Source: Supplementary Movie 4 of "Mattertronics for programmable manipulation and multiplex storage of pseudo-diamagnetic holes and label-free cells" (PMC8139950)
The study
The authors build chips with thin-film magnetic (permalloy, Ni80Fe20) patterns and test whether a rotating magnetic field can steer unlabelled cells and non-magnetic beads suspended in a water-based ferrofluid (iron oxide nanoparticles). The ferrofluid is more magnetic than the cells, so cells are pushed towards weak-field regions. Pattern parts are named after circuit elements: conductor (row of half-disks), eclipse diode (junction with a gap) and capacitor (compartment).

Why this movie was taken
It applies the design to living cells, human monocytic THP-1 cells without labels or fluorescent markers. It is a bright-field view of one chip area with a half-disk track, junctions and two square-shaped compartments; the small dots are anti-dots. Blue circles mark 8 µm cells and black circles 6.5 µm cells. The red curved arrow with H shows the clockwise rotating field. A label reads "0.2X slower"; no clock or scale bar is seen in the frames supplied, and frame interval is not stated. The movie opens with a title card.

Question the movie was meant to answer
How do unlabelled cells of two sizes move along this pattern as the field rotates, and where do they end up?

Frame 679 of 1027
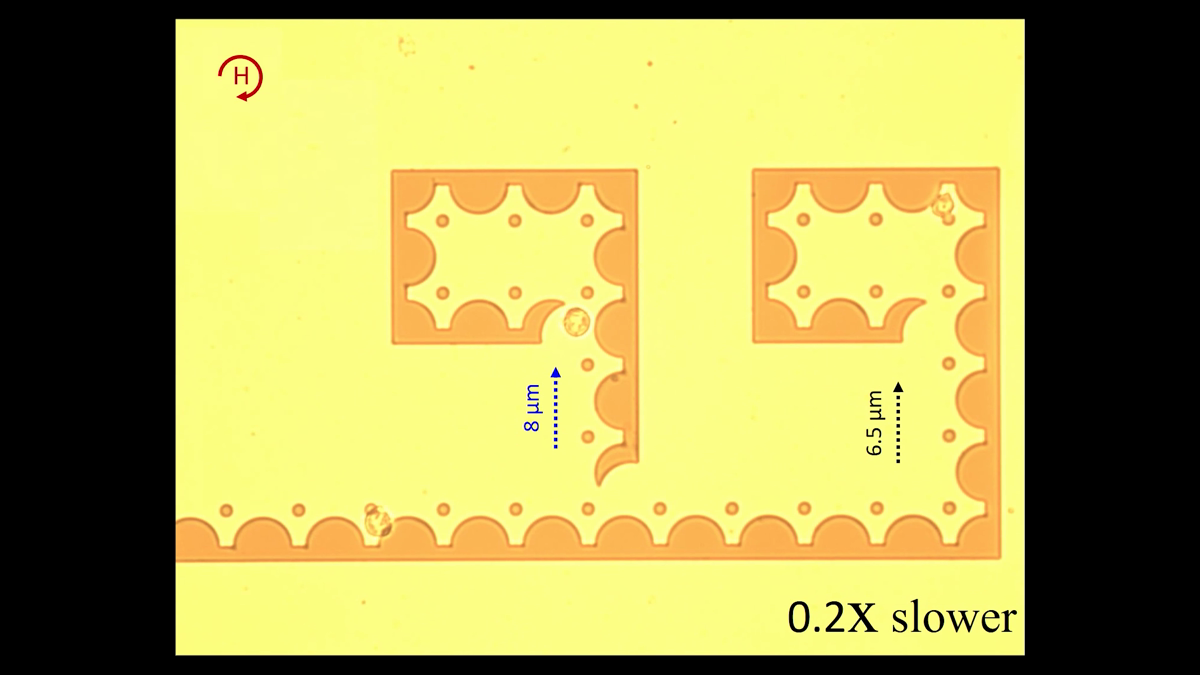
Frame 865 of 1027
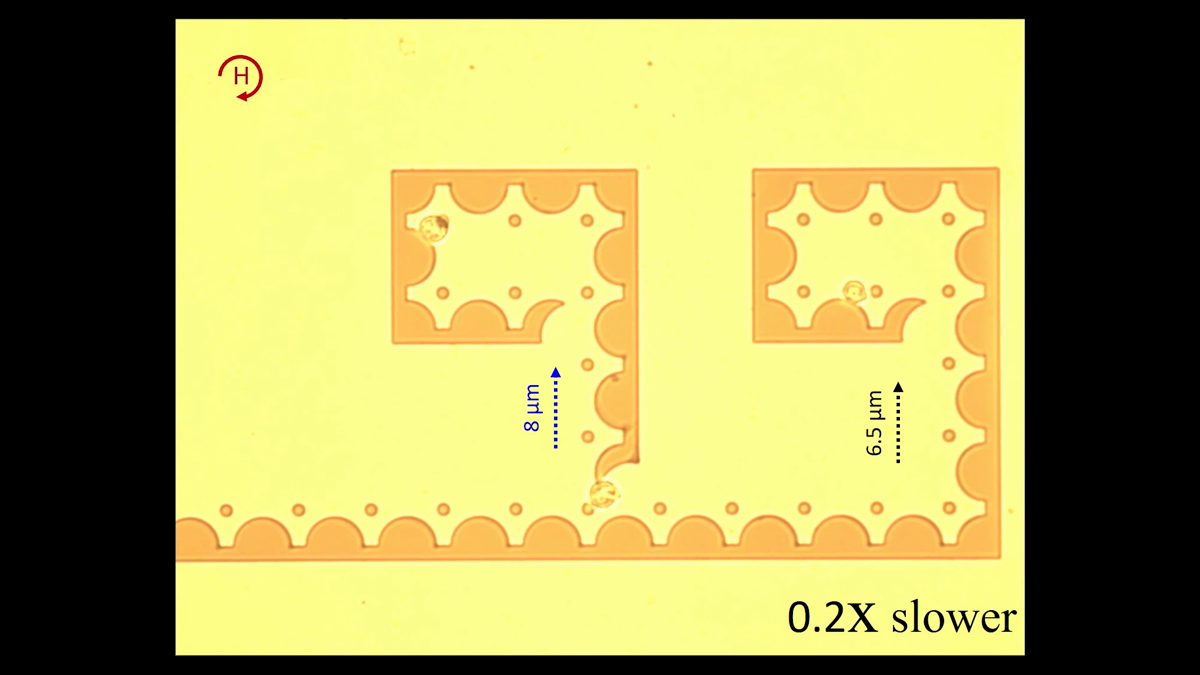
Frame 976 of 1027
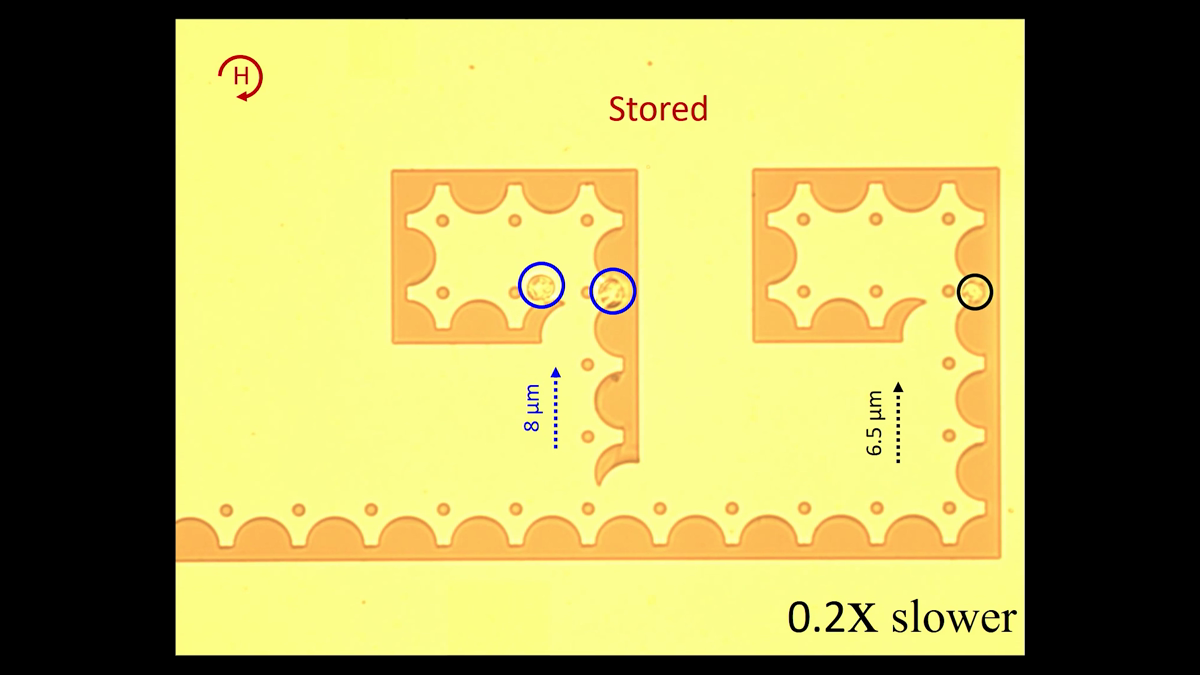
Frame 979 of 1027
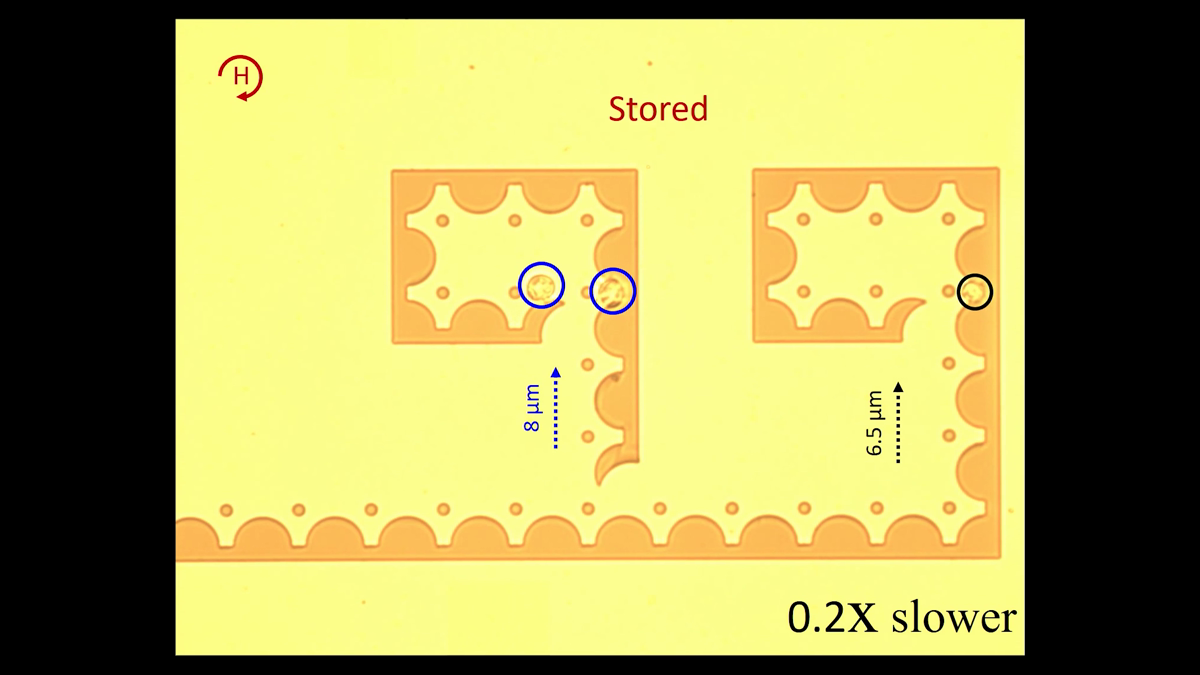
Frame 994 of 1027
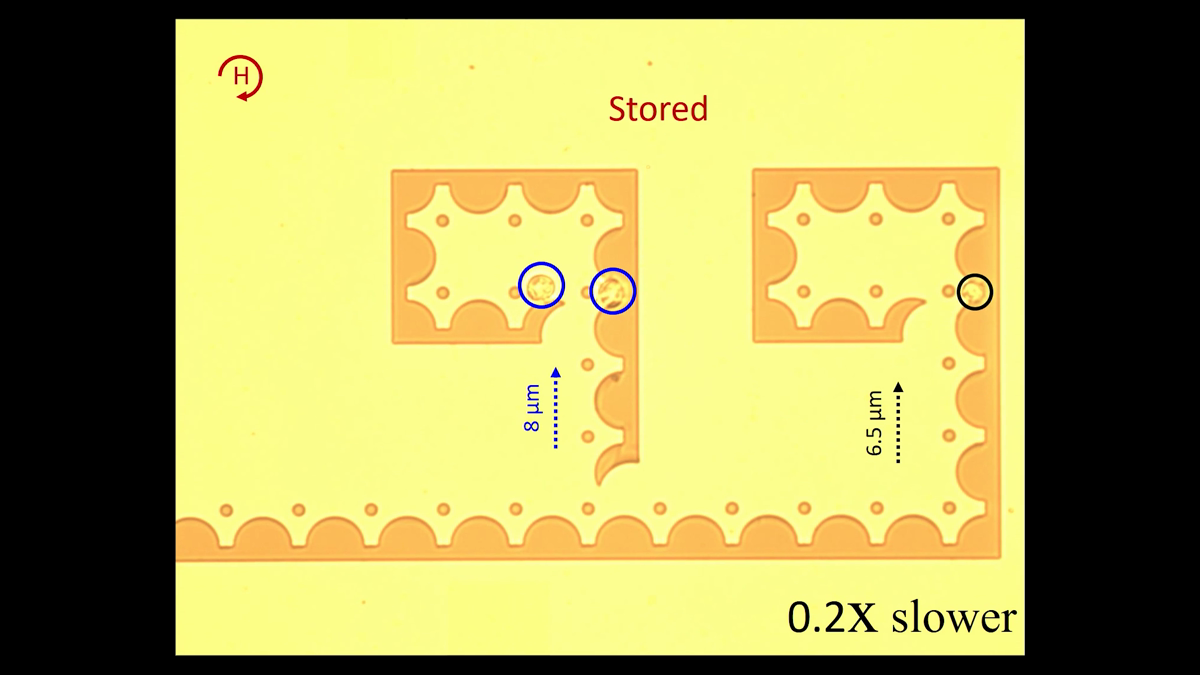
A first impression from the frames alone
An 8 µm cell fails its first size-sorting crossing, loses one step and succeeds on the next. Seen: the first 8 µm cell goes from the crown under the tip (142) onto the branch by 171. The second reaches the same place at 823 but is still there at 852 and 865 after falling back to the track gap in between, and is on the branch at 880. The other two cells keep stepping, so the field had not stopped. Inference: near the threshold the junction may behave as a repeated chance trial each half-turn, and the competing track site happened to return the cell to the same gap and not pass it forward. Sorting purity would then depend on where failed cells are put back. Alternatives are a slightly smaller, denser or lower-riding cell, attached debris, or a different spin orientation on arrival.

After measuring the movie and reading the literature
Cell misses a magnetic junction, then crosses
One of two large unlabelled cells failed to jump from a magnetic track to a side branch, slid part-way back, and crossed one field turn later, by when it had spun about half a revolution; why it failed is not known.

What cannot be tested here comes first: why the cell failed. Two large cells made three attempts at the first branch and one failed, too few to separate chance, orientation, height or drag.

The event itself is real. The chip pushes unlabelled monocytic cells towards weak-field spots that move as a field turns; large cells should leave the track at the first branch. The first large cell rose over the crown, slipped left under the branch tip and crossed at once. The second reached the same place, moved left under the tip at frames 823-829, but stood 8 pixels behind where it stood at the same field phase on its later success. It slid about half-way down the near side of the same half-disk, rose again and crossed at 865-873. Ferrofluid spots on the pattern show matching field phase, and the stage shake recurs in the successful cycle. No other cell touched it, and its radius overlaps that of the first.

The first reading needs two changes. Tries come once per full field turn, about 40 frames, not each half-turn. And the cell stayed on the flank of the half-disk and did not drop into the gap. The return may be geometry more than luck, because the tip had drawn the cell to the approach side; this is inferred from one failure.

Orientation is a possible trigger. All three cells turned by about half a revolution per field cycle, in 12 of 12 intervals measured (164-194 degrees; frame-by-frame sums scatter more, 148-198). The second large cell also turned about half-way in the failed cycle, without net advance. Its small protrusions faced the tip in the failure and away in the success. I then asked whether orientation shifts this cell on five ordinary crowns. With protrusions left it sat about 1.6 pixels further right and 1.8 lower, in the direction of the failure, but this rests on two crowns against three, has a 1 in 10 chance of arising at random, overlaps at another phase and is far smaller than 8 pixels. Orientation remains possible, not shown.

The paper plots incomplete bead switching in some geometries; in the text read, no failed cell crossing was found, and Fig 7b skips it. The comparable bead in Movie 3 crossed first time, 1 of 1. A labelled sorter reports 88.9% efficiency, so imperfect jumping is known. What is left as new is the fate of one failed cell and its half-turn between tries. Counting many attempts by orientation and size would settle the cause.

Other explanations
1. Brief unseen change in drag, surface contact or height, or chance at threshold (about 55% as trigger). For: phase and crown position match, outcome differs. Against: nothing direct; not testable here.
2. Orientation (about 25%): see above; weak and mixed support.
3. Cell 2 slightly smaller than cell 1 (under 10% as sole cause). Radii overlap and the same cell crossed a cycle later; it may still sit nearer threshold.
4. Debris or neighbour contact (about 5%). No other cell is near. Dark patches occur where a cell overlaps an anti-dot or edge, and on cell 1 too. The protrusions were present in both attempts.
5. Different approach history (about 5%). Attempt 2 started from part-way up, but the attempts coincide on the crown.
6. Field change, shake or splice (about 3%). Phase markers match, shake recurs in the success, motion is continuous.

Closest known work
Nearest opened: PMC8139950 (the source). Same chip and movie; bead efficiencies below 100% in some geometries imply failures. Left as new: what one failed cell did next, and its half-turn between tries.
PMC8867205 (passages opened): rotating-field sorter of magnetically labelled objects and THP-1 cells; size-dependent phase lag decides a jump; mean efficiency 88.9% for micro-objects; live THP-1 15.1 µm. Same: imperfect, lag-controlled jumping. Differs: labelled, other junction; no retry in the passages read.
PMC8224445, PMC7935980, PMC9783610: abstracts only, not opened; bead or labelled transport on micromagnets. Searches for cell spin in ferrofluid returned nothing close, which is weak evidence of absence.

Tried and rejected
- Phase registration returned near-zero shifts despite visible shake; replaced by brute-force shifts.
- The cell 3 link merged with cell 1 after about frame 159 and was used only before that; later positions were fitted from eye-given starts.
- No-slip rolling: a 72 px step would need about 332 degrees; the failed cycle with no net advance gave 172-186 degrees. Rejected for cell 2 in that cycle; partial slip on ordinary steps is not excluded.
- Orientation shifting position on ordinary crowns: weak, 2 against 3 crowns, mixed by phase.
- Chance per half-turn: rejected; tries came one full field cycle apart.

